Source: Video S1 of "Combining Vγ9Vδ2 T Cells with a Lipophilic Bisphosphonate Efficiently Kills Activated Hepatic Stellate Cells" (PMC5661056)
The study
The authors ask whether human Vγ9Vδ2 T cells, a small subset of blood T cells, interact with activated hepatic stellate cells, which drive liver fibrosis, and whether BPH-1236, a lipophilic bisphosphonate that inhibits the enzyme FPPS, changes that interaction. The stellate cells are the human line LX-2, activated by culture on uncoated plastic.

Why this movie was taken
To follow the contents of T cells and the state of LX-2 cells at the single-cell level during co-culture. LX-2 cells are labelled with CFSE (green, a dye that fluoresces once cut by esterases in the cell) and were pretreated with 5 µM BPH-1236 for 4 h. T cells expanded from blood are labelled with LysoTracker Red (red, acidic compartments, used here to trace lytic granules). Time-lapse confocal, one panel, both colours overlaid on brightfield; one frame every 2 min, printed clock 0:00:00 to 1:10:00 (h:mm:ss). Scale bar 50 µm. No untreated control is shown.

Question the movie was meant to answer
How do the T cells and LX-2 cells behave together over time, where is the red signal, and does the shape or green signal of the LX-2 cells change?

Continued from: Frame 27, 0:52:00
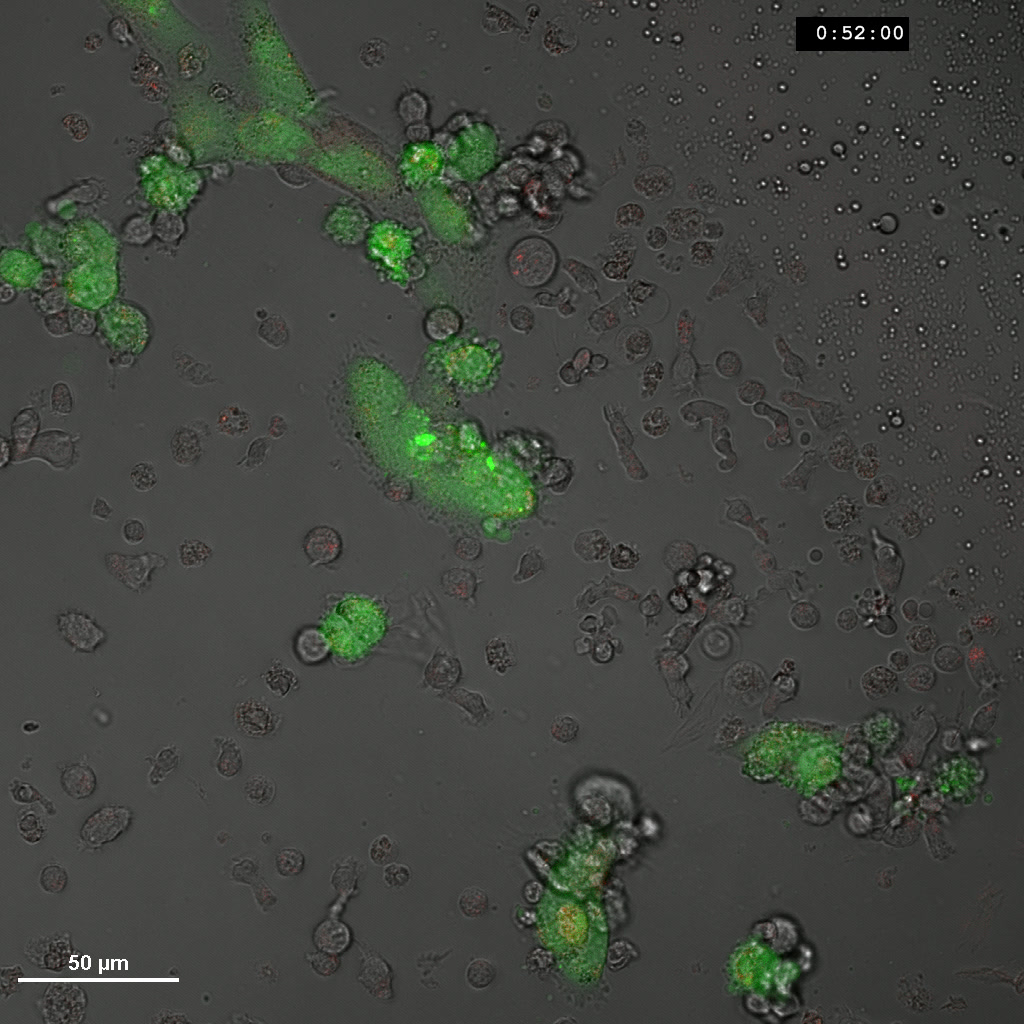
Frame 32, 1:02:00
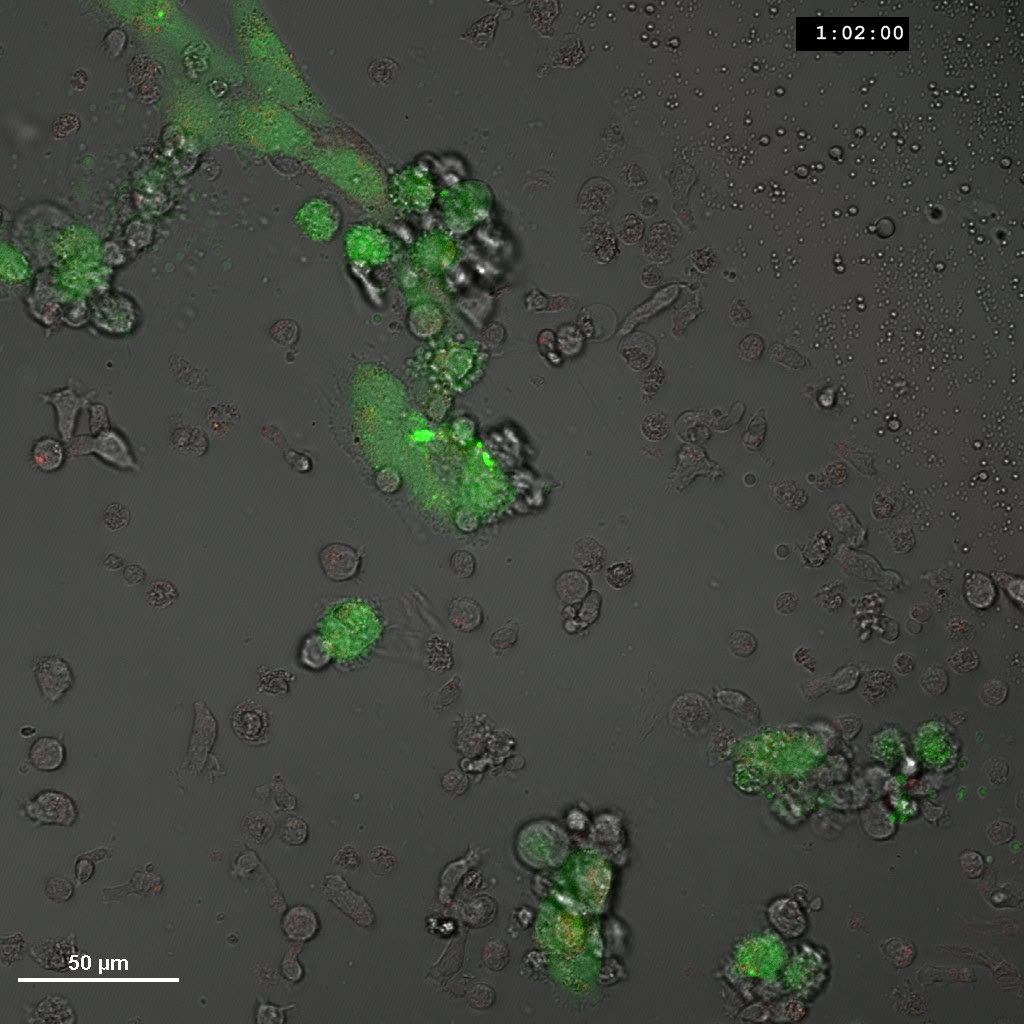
One LX-2 cell now breaks apart, the clearest sign of target cell death so far, and it does so beside a T cell with polarized LysoTracker. The contracted, blebbed cell between the upper sheet and the left group already has several T cells on it at 52 min. A further T cell with a LysoTracker pool touches it at 54; at 56 this T cell has flattened against it with the pool at the contact. By 58 the target is a granular remnant shedding CFSE-bearing fragments, which persist to 62. The pool is lost from view at 58 but lies beside the remnant again at 60-62, so it was not simply emptied. Granule-mediated injury is plausible, but the cell was contracted long before, and late apoptosis begun by earlier contacts or the drug would look similar.

In the left group, the lower body loses CFSE mostly at 52-54 min and never recovers its former brightness while its outline stays sharp, so leakage is likely. A pale balloon about 20 µm wide swells from the same group by 54, as expected when a leaky membrane takes up water.

The spindle cell above the central group rounds between about 54 and 60, as the upper T cell cluster shifts against it, and keeps CFSE; a thin spread extension below it remains to 62. On the lower group, a round body at the site of the earlier CFSE-negative mass shows clear CFSE at 60-62, so that mass cannot be counted as lysed. The rounded isolated cell still holds CFSE after about 38 min of contact, so targets differ in outcome.

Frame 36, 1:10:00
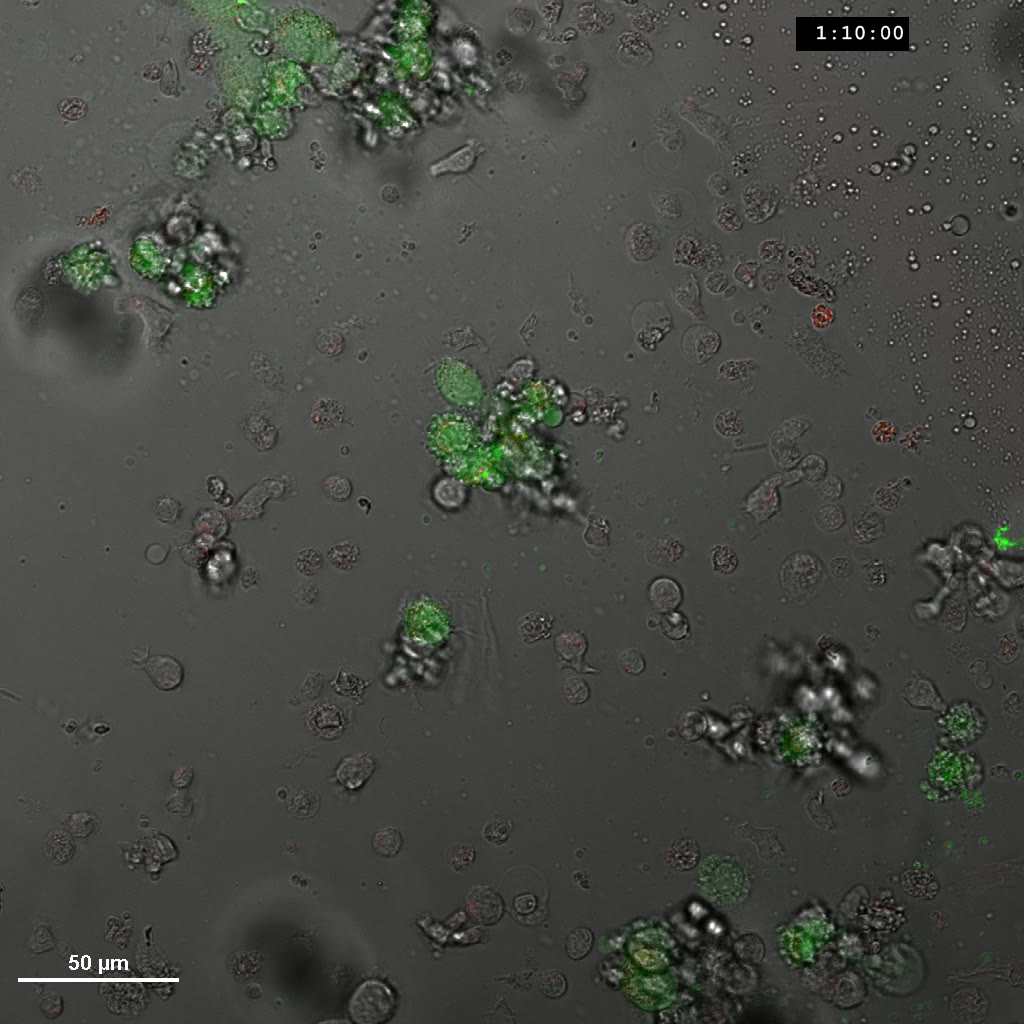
The remaining LX-2 cell contacts and adhesions now fail, and a second cell fragments. In the lowest pair, the cell ringed by T cells, whose CFSE was visible at 1:02, breaks into separate CFSE-bearing vesicles over 1:04-1:08, so it disperses rather than simply dims. Late apoptotic breakup or injury by its T cells would fit. A swollen, CFSE-poor body lies there at 1:10, consistent with permeabilization and osmotic swelling.

The contracted upper cells pull away from the central group by 1:04 and bunch against the sheet, taking the last thin extension with them, probably because cortical tension exceeds cell-cell adhesion. The central group's spread body, still flat at 1:08, is several rounded bodies at 1:10, and much of the upper sheet has balled up too. That last step also shifts the field about 25 µm and rearranges the free T cells, so its apparent speed is unreliable; disturbance or an unrecorded gap is possible. The isolated rounded cell still holds CFSE beside its retraction fibres.

Some free cells are also failing: a few carry transparent balloons around compact bodies, and LysoTracker brightens in a few shrunken, granular ones, perhaps stressed T cells, not at LX-2 contacts. Contraction and death of at least two contacted LX-2 cells are supported; granule delivery, and T cell versus drug causation, remain unproven.

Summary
Vγ9Vδ2 T cells are known to sense IPP build-up after FPPS inhibition and to kill by releasing granules at contacts. Here, drug-pretreated LX-2 cells begin mostly spread and CFSE-filled, though one group is already blebbed. T cells settle and crawl among them.

Between 0:04 and 0:20 several LX-2 cells retract processes, including an isolated cell without an obvious T cell partner. From 0:22 contraction more often follows contact: T cells collect at margins and process tips, then processes vanish and bodies bleb, reaching the upper sheet by 0:36. Actomyosin tension exceeding adhesion probably drives this.

By 0:52 much of the population is rounded and ringed by T cells. One contacted cell fragments at 0:54-0:58 and a second, in the lowest pair, at 1:04-1:08, the best evidence of death. By 1:10 rounded, blebbed bodies among T cell clusters dominate. The steps to 0:32 and 1:10 also shift the field and scatter T cells, so their apparent speeds are unreliable. Most bodies keep some CFSE, so contraction generally precedes gross membrane failure.

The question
The movie answers partly. T cells crawl, make lasting contacts and gather around LX-2 cells, clearly by 0:36 and 0:52. LX-2 shape changes strongly: spread cells at 0:00 are mostly rounded and blebbed by 1:10. CFSE persists in most bodies. Apparent losses at 0:32 and 0:42 are not reliable lysis, because signal later returns at these sites as the optical section and cell height change. The left group's lower body stays dim after 0:54 while in focus, so leakage is likely there.

LysoTracker stays mainly as small puncta in T cells. At two LX-2 contacts it pools on the facing side: on the lower pair at 0:36-0:38, just before one lobe blebs, and at 0:56 on the cell that fragments by 0:58. This fits granule polarization, but release is not shown. Without untreated or T cell-free controls, the movie cannot separate drug from T cell effects.

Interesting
1. The isolated LX-2 cell rounds by 0:20, before its T cell arrives near 0:24, and holds CFSE to 1:10. Contraction may therefore be partly independent of contact, and targets may differ in resistance. The order is fairly certain, the cause is not. Test with drug-treated LX-2 cells alone, T cell-conditioned medium and a ROCK inhibitor, adding a membrane-impermeant death dye.

2. T cells gather in multicellular clusters at some LX-2 cells while many others remain free, and LysoTracker pools at very few contacts. Chemokine recruitment, T cell-T cell adhesion, summed sublethal hits or granule-independent killing could explain this; human NK cells, for example, kill adherent cancer targets mainly through Fas ligand [PMC5216932]. Clustering is clear; cooperation is speculative. Test by tracking T cells, blocking LFA-1, chemokine receptors or Fas ligand, inhibiting granule release, and relating contact number to calcium influx and death.

3. Signal in the LysoTracker channel overlies some LX-2 bodies from 0:00. The strongest patch, in the lower group, rises about fourfold by 0:56 and is three to five times stronger than in other LX-2 areas of equal CFSE, so CFSE bleed-through alone is unlikely. Escaped dye in LX-2 lysosomes could cause it, so it need not be transferred granules. I am moderately confident. Test with single-label controls and granzyme B-fluorescent T cells.

